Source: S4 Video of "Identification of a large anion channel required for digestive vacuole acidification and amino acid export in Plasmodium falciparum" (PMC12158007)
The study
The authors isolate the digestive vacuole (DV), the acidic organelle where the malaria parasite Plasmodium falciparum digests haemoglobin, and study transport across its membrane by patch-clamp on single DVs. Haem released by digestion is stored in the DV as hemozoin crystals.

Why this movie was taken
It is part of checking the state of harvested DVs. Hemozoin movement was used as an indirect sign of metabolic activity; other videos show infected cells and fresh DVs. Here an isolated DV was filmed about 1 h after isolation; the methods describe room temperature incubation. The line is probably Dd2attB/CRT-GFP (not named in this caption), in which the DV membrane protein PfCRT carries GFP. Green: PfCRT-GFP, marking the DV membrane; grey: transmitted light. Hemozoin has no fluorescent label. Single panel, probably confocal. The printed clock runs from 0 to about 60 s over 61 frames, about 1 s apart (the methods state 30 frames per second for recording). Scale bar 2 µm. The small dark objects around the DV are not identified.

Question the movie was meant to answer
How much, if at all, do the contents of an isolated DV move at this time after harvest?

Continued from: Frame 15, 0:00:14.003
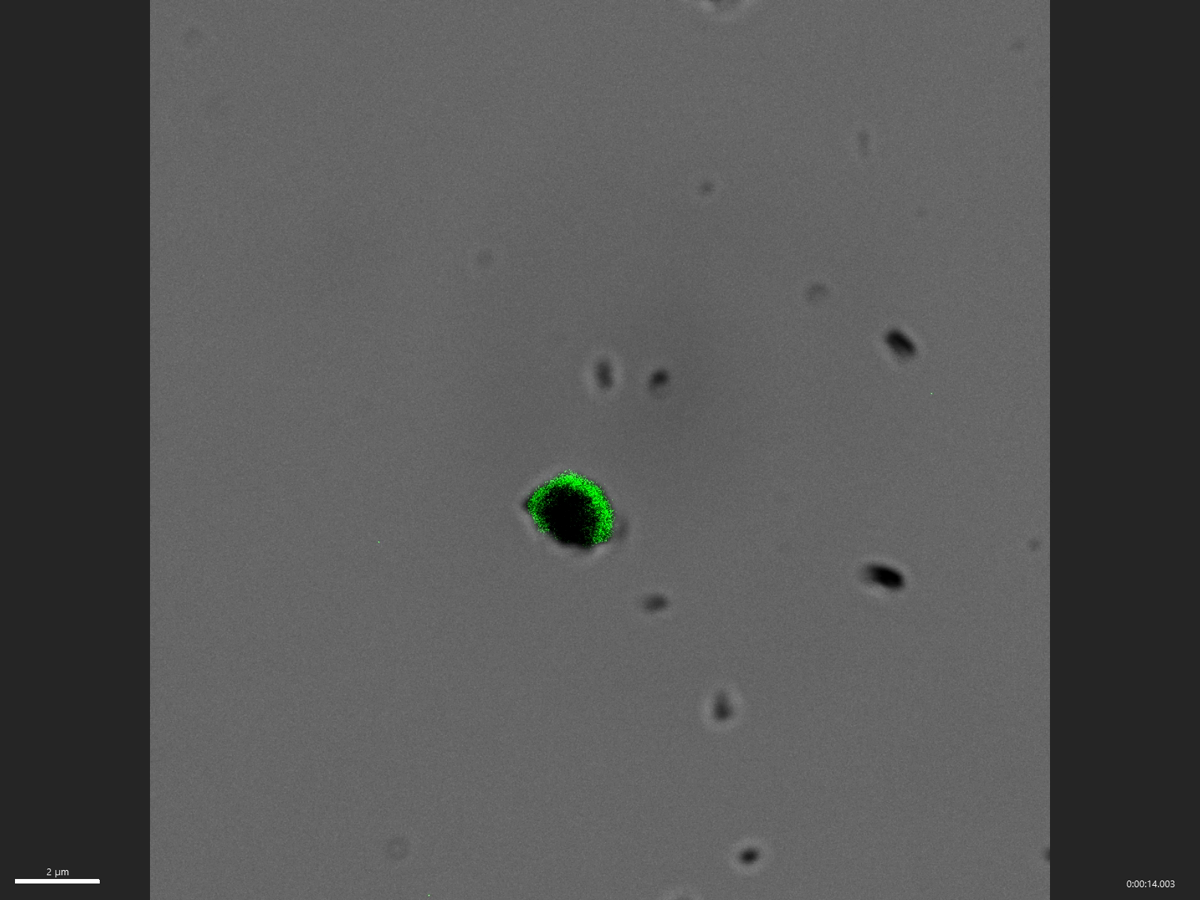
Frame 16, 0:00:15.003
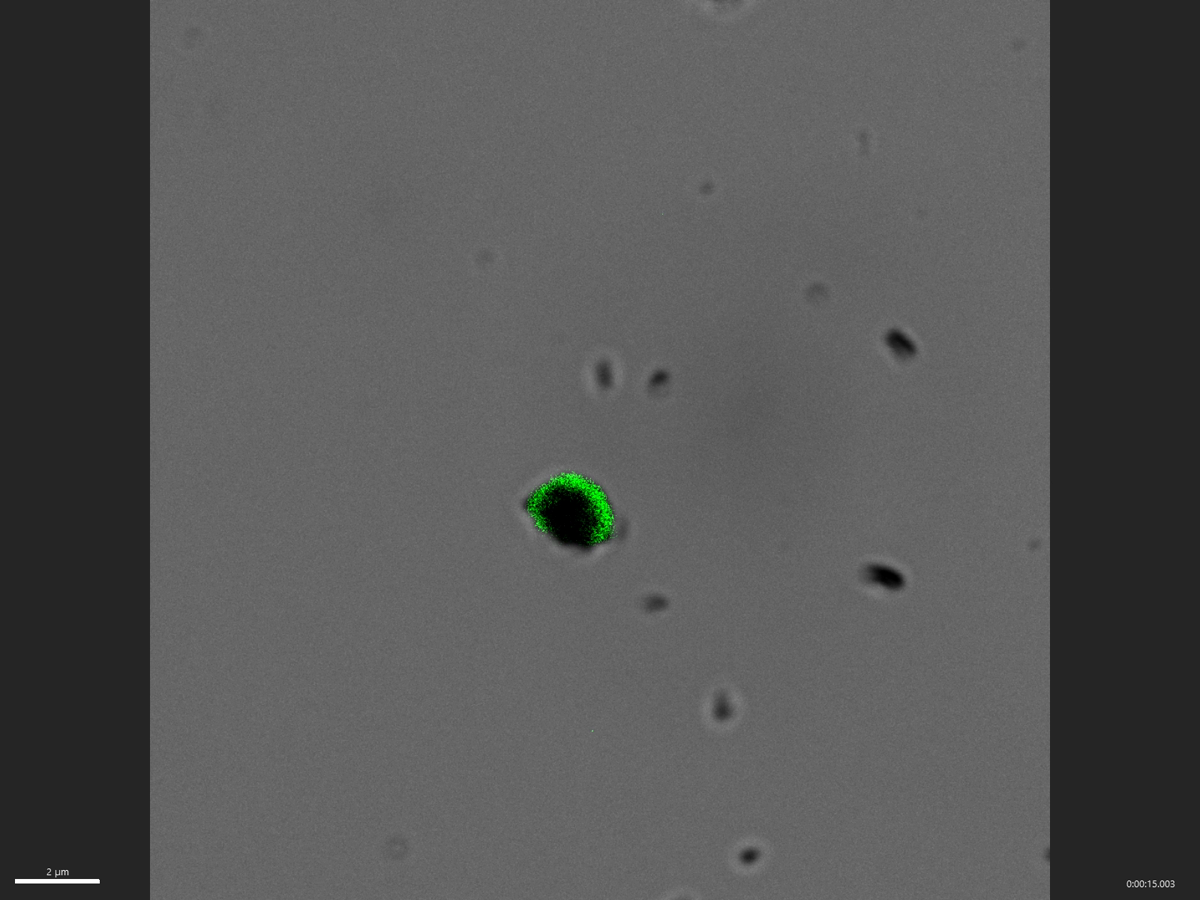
The vacuole shows no resolvable change over this second: the hemozoin clump has not rearranged, the PfCRT-GFP rim differs only in grain, and the faint body at the flank holds its place. The out-of-focus shadow, by contrast, moves roughly 2 µm past the vacuole, though its diffuse edge makes that a rough figure. If it is cast by something as large as a cell remnant, that is faster than diffusion would usually carry it, so the bath above is probably flowing slightly. Neither the vacuole nor the rods follow, which fits attachment to the glass, although flow is also weaker close to a surface.

The vacuole also keeps its size, with no swelling or shrinkage. Water usually crosses membranes within seconds to minutes, so any osmotic adjustment to the bath was probably finished long before this recording. Constant size therefore fits a sealed vacuole at equilibrium as well as a leaky one held in shape by its crystals.

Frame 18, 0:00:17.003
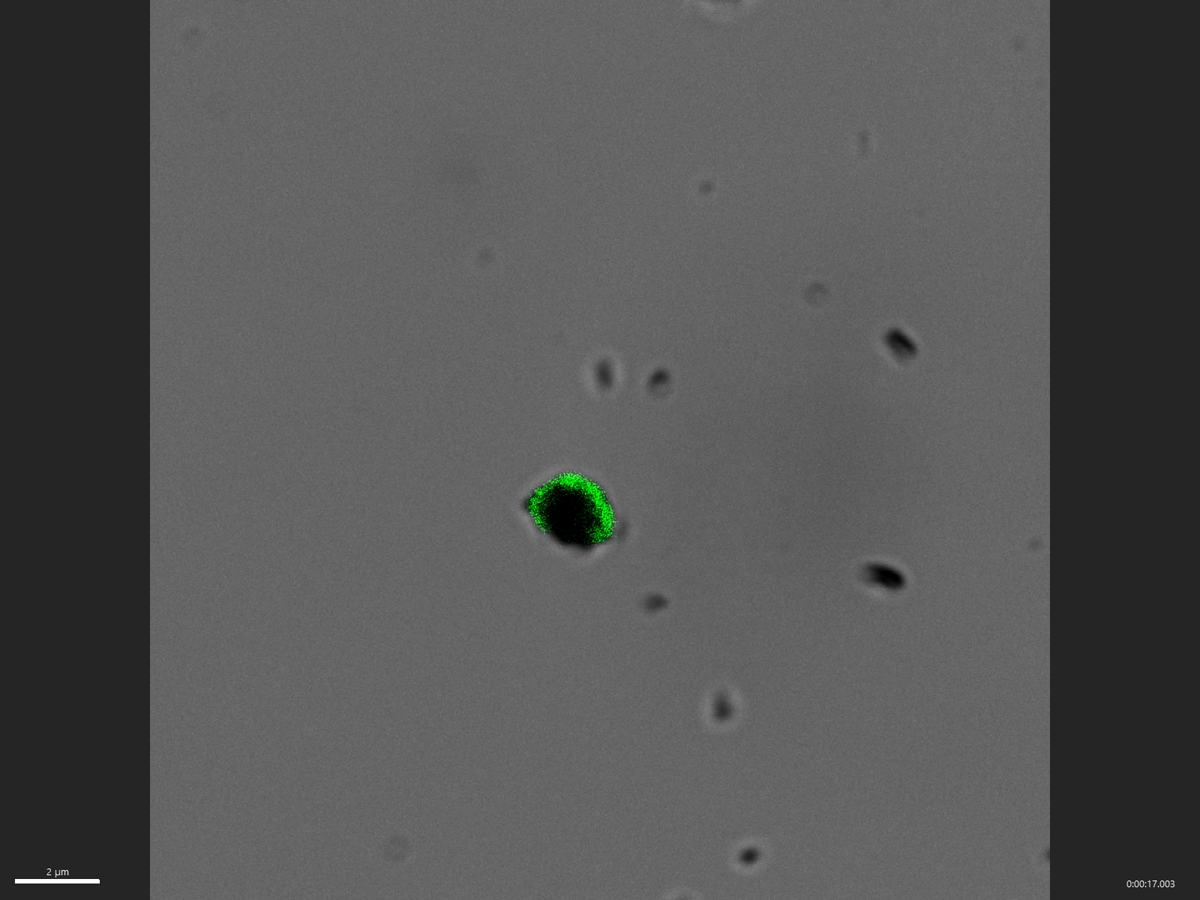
The vacuole shows no resolvable change over these two seconds: the hemozoin mass does not rearrange, PfCRT-GFP covers the same part of the edge, and the faint flank body stays attached. The few PfCRT-GFP pixels near the gap are too sparse to suggest that labelled membrane is spreading across it.

The bath is still mobile. The broad out-of-focus shadow and a fainter one farther away each travel roughly 2 µm. They share a direction along one axis but separate along the other, so a single uniform current cannot explain both paths. The broad shadow has now kept nearly the same heading for about 14 s and gone some 14 µm, which diffusion of so large an object would hardly produce, so slow flow probably carries it. The smaller one may add its own diffusion, or lie at a height where the flow differs. The vacuole's stillness within this moving bath fits attachment to the glass and does not reveal what is holding its crystals together.

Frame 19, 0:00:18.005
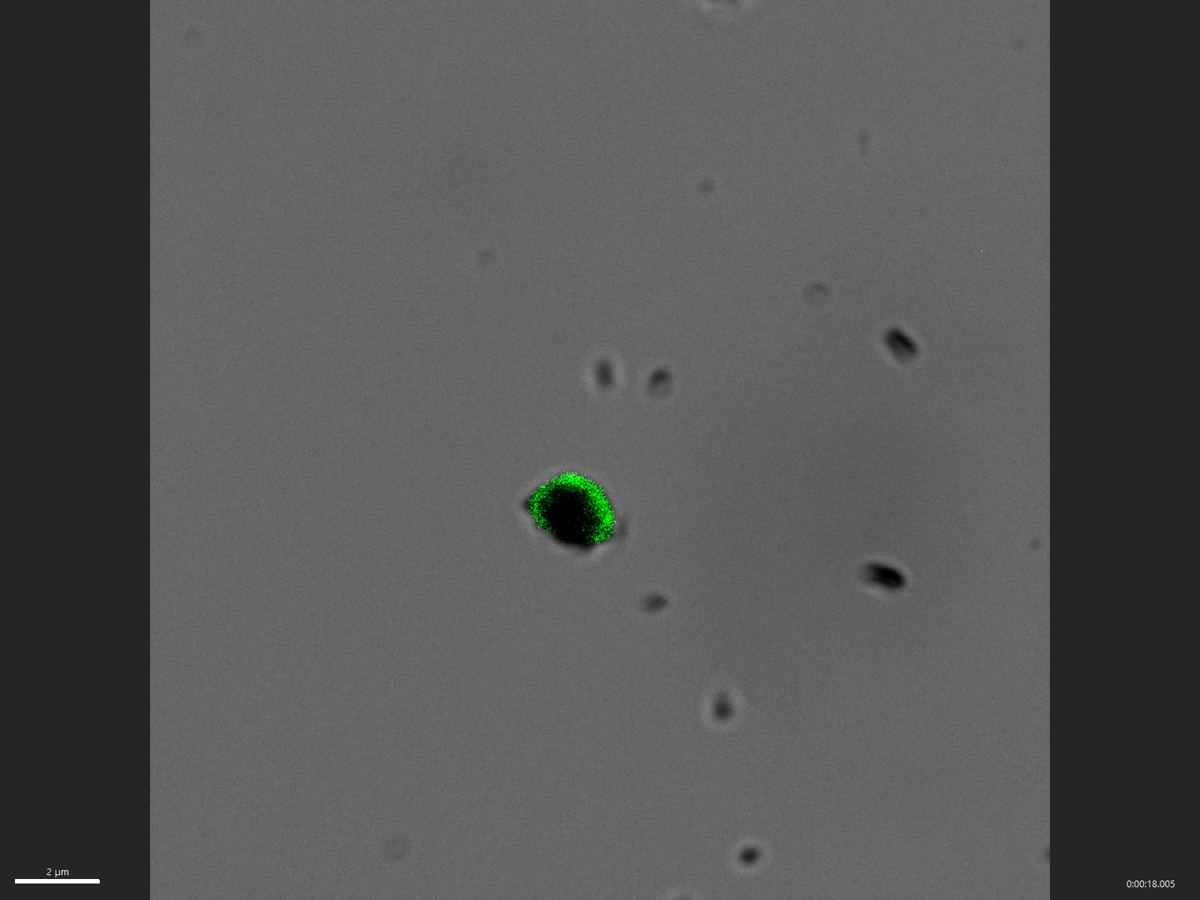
The vacuole again shows no resolvable change over this second: the hemozoin mass keeps its arrangement and the faint flank body stays attached. A few more PfCRT-GFP specks lie along the edge of the gap and over the nearby crystals, but the change is within frame-to-frame grain, or a slight focus shift, and is not evidence that labelled membrane is spreading. The large out-of-focus shadow moves on by about 1 µm on its steady course, while the smaller one hardly moves but becomes fainter and more diffuse, so it has perhaps moved away from the focal plane.

The gap's persistence is informative. Membrane proteins commonly diffuse at about 0.01 to 0.1 µm²/s, so in an hour PfCRT should spread through any continuous, fluid membrane this small. A bare patch lasting that long would need a barrier or anchored protein. Masking by hemozoin, membrane out of focus, or a real break therefore remain the likelier explanations, and these frames cannot choose among them.

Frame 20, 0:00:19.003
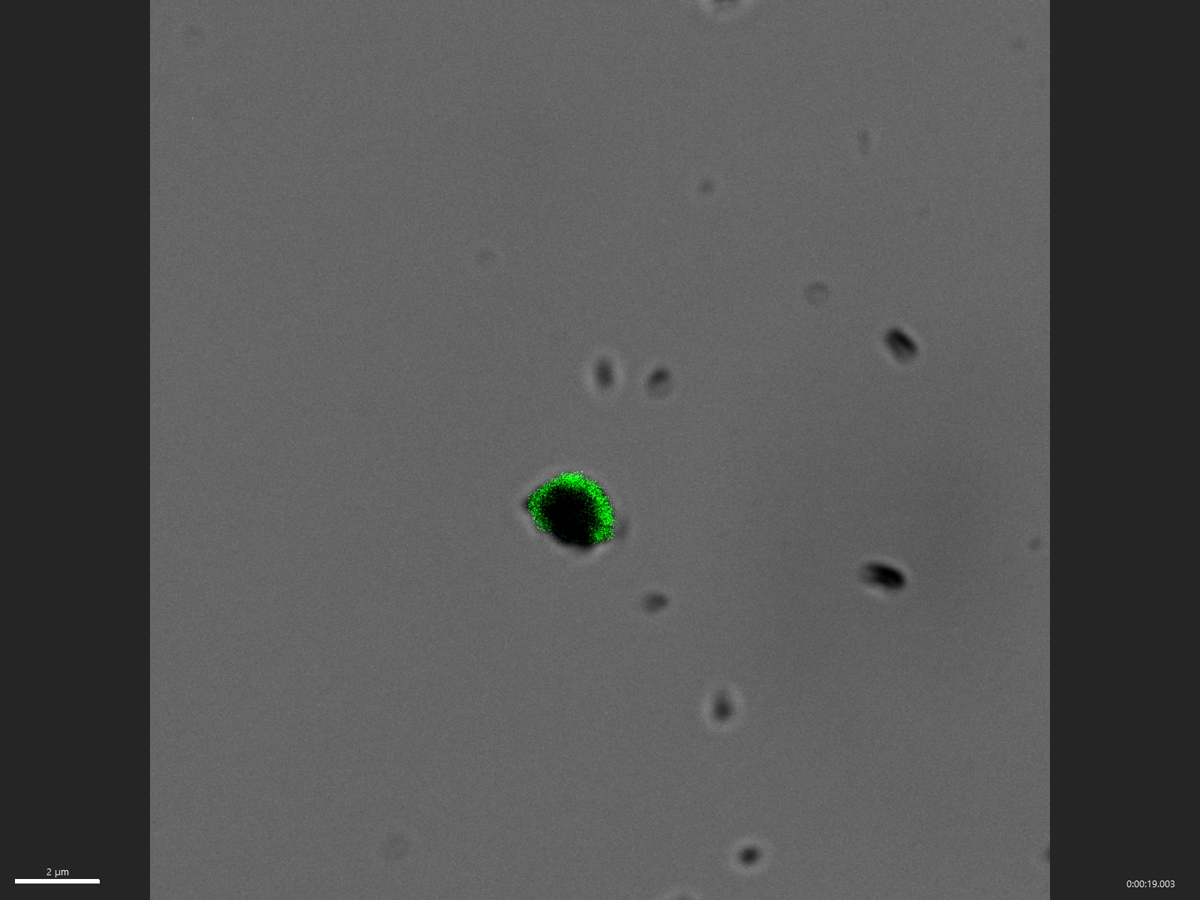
The vacuole shows no resolvable change over this second: the hemozoin clump keeps its arrangement and the faint flank body stays attached. The extra PfCRT-GFP specks along the gap have thinned again, on both sides and over the nearby crystals. A change that reverses this quickly supports signal grain or a slight focus shift rather than labelled membrane closing the gap.

Cooling is also a poor explanation for the stillness. If the vacuole was imaged at room temperature, as it was incubated, enzymes and pumps would typically run about two- to fourfold slower than at 37 °C. Thermal diffusion in water, however, would fall by only about a third. Free crystals should therefore still jiggle visibly, so packing, sticking or a very viscous lumen remains the likelier cause. Cooling could matter indirectly if it thickened the lumen or left it without energy, but these frames cannot test that.

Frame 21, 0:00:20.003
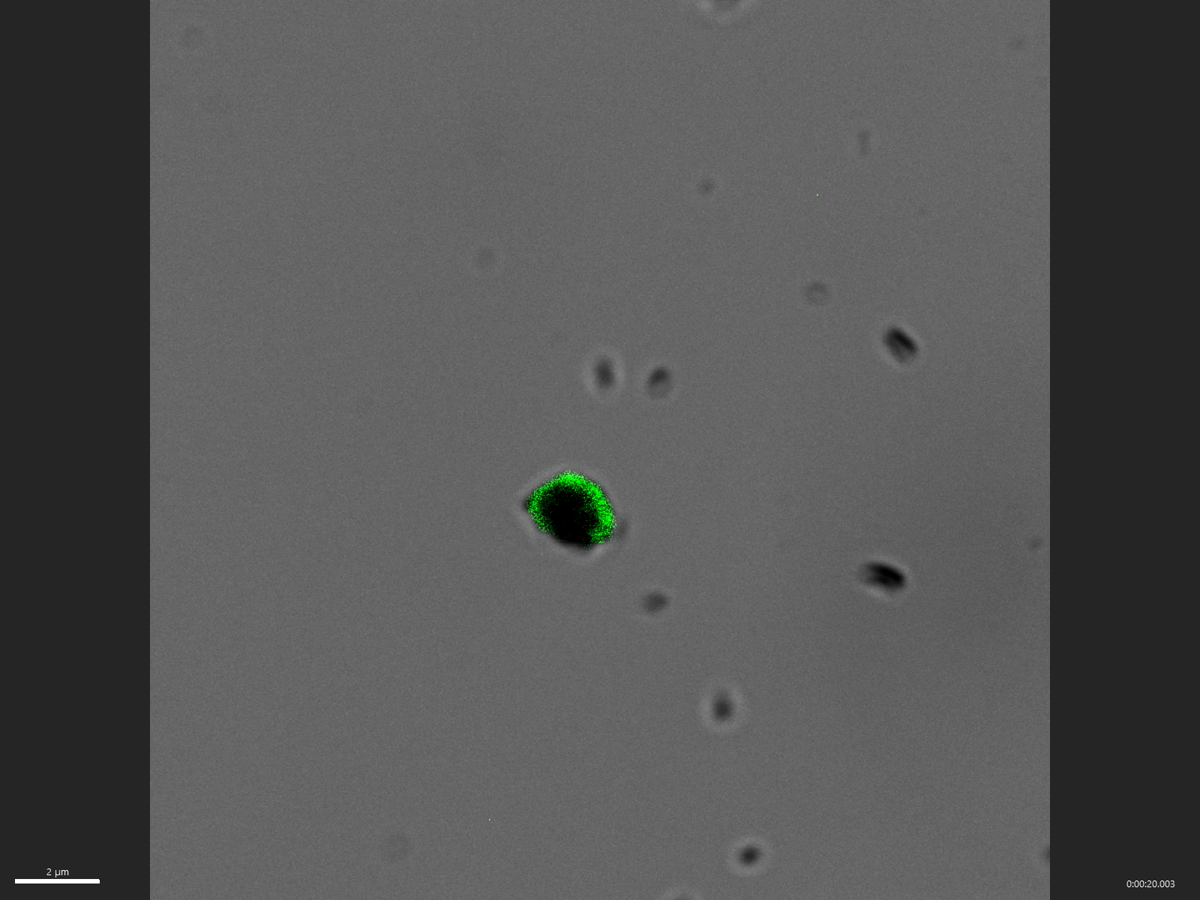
The vacuole shows no resolvable change over this second. The hemozoin mass keeps its arrangement, the faint flank body stays attached, and the PfCRT-GFP rim and the specks over the crystals differ only in grain. The broad out-of-focus shadow travels on by more than 1 µm toward the edge of the field along the same course, so the bath is still flowing past a vacuole that does not follow.

The vacuole's steady shape is a further clue to why its crystals are still. A fluid membrane inflated by its contents tends to round up, yet this outline stays angular, drawn to a blunt corner on the side away from the flank body. The PfCRT-bearing membrane is therefore probably draped over the crystals or held by adhesion, leaving little free lumen for them to tumble in. That could follow from lost volume, but attached debris could exaggerate the corner, and without an earlier view of this vacuole the loss cannot be shown.

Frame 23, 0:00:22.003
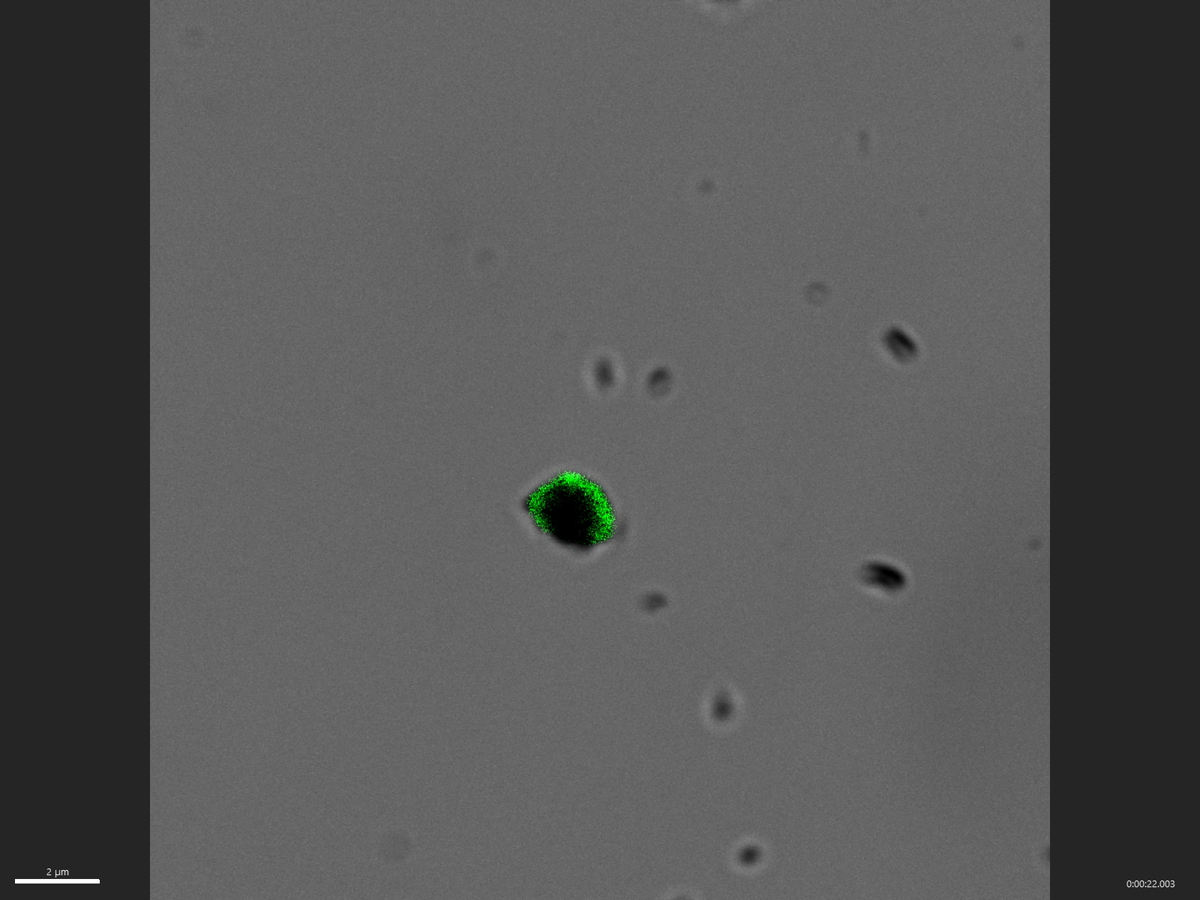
The vacuole shows no resolvable change over these two seconds: the hemozoin clump does not rearrange, the faint flank body stays attached, and PfCRT-GFP differs only in grain. The diffuse shadows are displaced again, by roughly 2 to 3 µm, so the bath remains mobile around attached material.

One proposed driver of crystal motion is chemical. Haemoglobin oxidation in the vacuole generates hydrogen peroxide, and recent work suggests that its breakdown at hemozoin surfaces can propel the crystals. Isolation stops haemoglobin delivery, so an hour later this fuel has probably dwindled, even if the membrane were still sealed and acidified. Loss of propulsion would therefore not require membrane failure. Fuel loss alone would still leave free crystals jiggling thermally, so the lack of visible rearrangement continues to favour packing, sticking or a very viscous lumen as an additional restraint. Peroxide is not measured here, so its role remains a guess.

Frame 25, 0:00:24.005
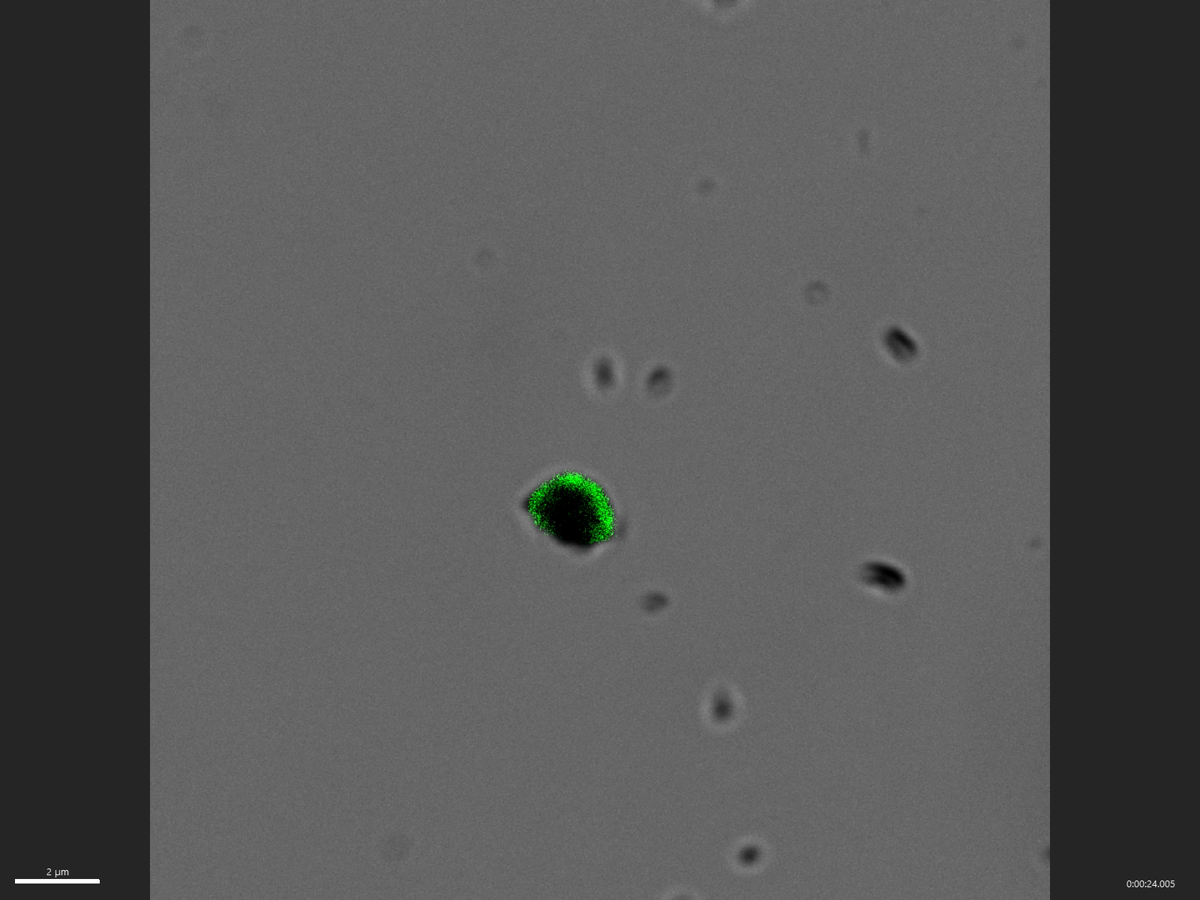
The vacuole shows no resolvable change over these two seconds: the hemozoin clump does not rearrange, the faint flank body stays attached, and the PfCRT-GFP rim keeps its extent. The large out-of-focus shadow moves away and fades at the edge of the field, while the rods near its path neither shift nor turn, which again fits attachment to the glass.

PfCRT-GFP specks are somewhat more numerous over the crystals, but an earlier rise reversed within a second, so this is not evidence of membrane spreading. Their scarcity does not mean the crystals are bare. If the imaging is confocal, membrane about 1 µm above or below the focal plane would be largely rejected, and hemozoin would further dim light from its far side. PfCRT-bearing membrane could therefore cover the clump and still give only this sparse signal, so whether the vacuole is sealed remains open.

